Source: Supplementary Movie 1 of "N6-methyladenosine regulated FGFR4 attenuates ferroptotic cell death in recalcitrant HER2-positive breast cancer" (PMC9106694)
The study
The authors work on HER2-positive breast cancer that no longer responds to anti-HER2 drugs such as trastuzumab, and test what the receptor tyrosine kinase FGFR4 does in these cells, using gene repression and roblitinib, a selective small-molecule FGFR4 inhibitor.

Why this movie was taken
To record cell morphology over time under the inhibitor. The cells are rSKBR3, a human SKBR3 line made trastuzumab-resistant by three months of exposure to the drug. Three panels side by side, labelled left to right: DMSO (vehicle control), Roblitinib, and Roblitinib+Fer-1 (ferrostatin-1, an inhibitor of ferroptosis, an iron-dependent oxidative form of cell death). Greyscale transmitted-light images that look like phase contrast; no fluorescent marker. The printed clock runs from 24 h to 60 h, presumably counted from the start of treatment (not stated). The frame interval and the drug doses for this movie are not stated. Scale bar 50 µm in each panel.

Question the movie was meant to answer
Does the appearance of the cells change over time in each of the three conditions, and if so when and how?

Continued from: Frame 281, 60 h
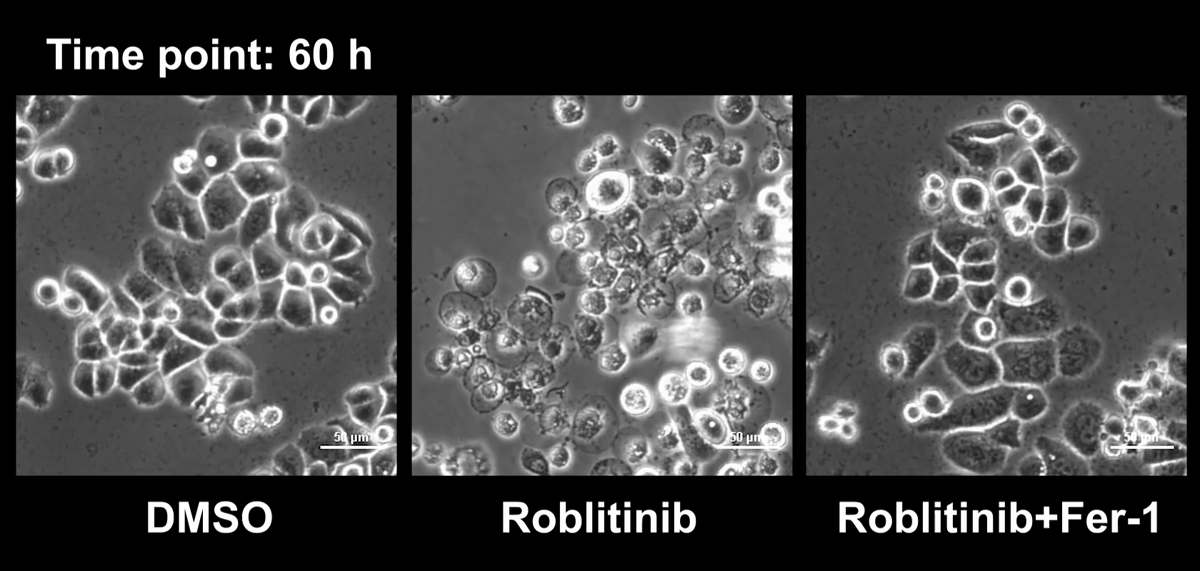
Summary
These rSKBR3 cells appear to depend on FGFR4 to keep lipid peroxidation below a lethal limit. At the first 24 h frame, all three conditions hold adherent, mostly polygonal islands. The printed label changes every 88-89 frames, so if each step is 12 h, frames are about 8 min apart. On that scale the first roblitinib-treated cell fails little more than an hour into the movie, near 25 h. Cells lose their bright borders, and many balloon into pale spheres around granular cores, as expected when a damaged membrane lets water in and the cytoplasm is diluted or lost. Death takes most of the smaller island by about 31 h, then erodes the larger one's core into the 36 h label. Lulls and isolated late deaths follow, the last one starting just before the 60 h label, and by the end inert ghosts dominate, with few survivors. DMSO cells round, bleb, divide and re-spread throughout, with rare granular deaths, and their islands become more crowded. Cells also given ferrostatin-1 keep their borders and keep dividing, with only occasional probable deaths.

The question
The movie answers the question clearly for morphology and largely for timing. Roblitinib cells change most: intact at the first frame, failing from about 25 h, extensively ballooned or granular by 36 h, and mostly ghosts at 48 and 60 h. DMSO cells change mainly through rounding and division. Ferrostatin-1 largely prevents the ballooning, which supports ferroptosis. This movie carries no lipid-oxidation or viability marker, but a companion movie of the same cells does: Liperfluo signal for lipid peroxides appears in the roblitinib panel and not above background with ferrostatin-1 or DMSO, and SYTOX entry follows, almost at once in one cell but about 6 h later in another. Ballooning may therefore begin well before the membrane is fully open. In that companion field another roblitinib-treated island stays largely intact to 72 h, so killing is patchy. One field per condition and no ferrostatin-1-alone panel limit the conclusion.

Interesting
First, cells kept alive by ferrostatin-1 still divide despite FGFR4 inhibition; several pairs become bordered cells. In five cells followed in each condition, the time from rounding to blebbing at division is about 1.2-1.8 h in DMSO and 1.2-2.1 h with roblitinib plus ferrostatin-1. FGFR4 may therefore matter more for survival than for cycling here. I am fairly sure of the divisions, less of the interpretation, because target inhibition is not shown. Lineage tracking with a histone reporter, EdU, phospho-FGFR4 and a ferrostatin-1-alone control would test it.

Second, early deaths cluster among neighbours, yet some neighbours persist and separate or loose cells also die. Damage may spread through membrane contacts, as shown in other cells (PMC11947162), or nearby cells may share similar susceptibility. I am sure of the clustering, unsure of the cause. Spatial statistics against shuffled death times and sparse versus dense plating could separate these.

Third, the longest-lived roblitinib survivor is a large cell that seems to form early, when two neighbours lose their shared border and one outline encloses two apparent nuclei. It rounds up and keeps its halo to the end without visibly dividing. It could be a tolerant fusion product, arrested, or only delayed, as other late survivors proved to be. I have low confidence in choosing among these. Membrane and nuclear markers, DNA-content staining, drug washout, and GPX4, glutathione and labile-iron measurements would help.

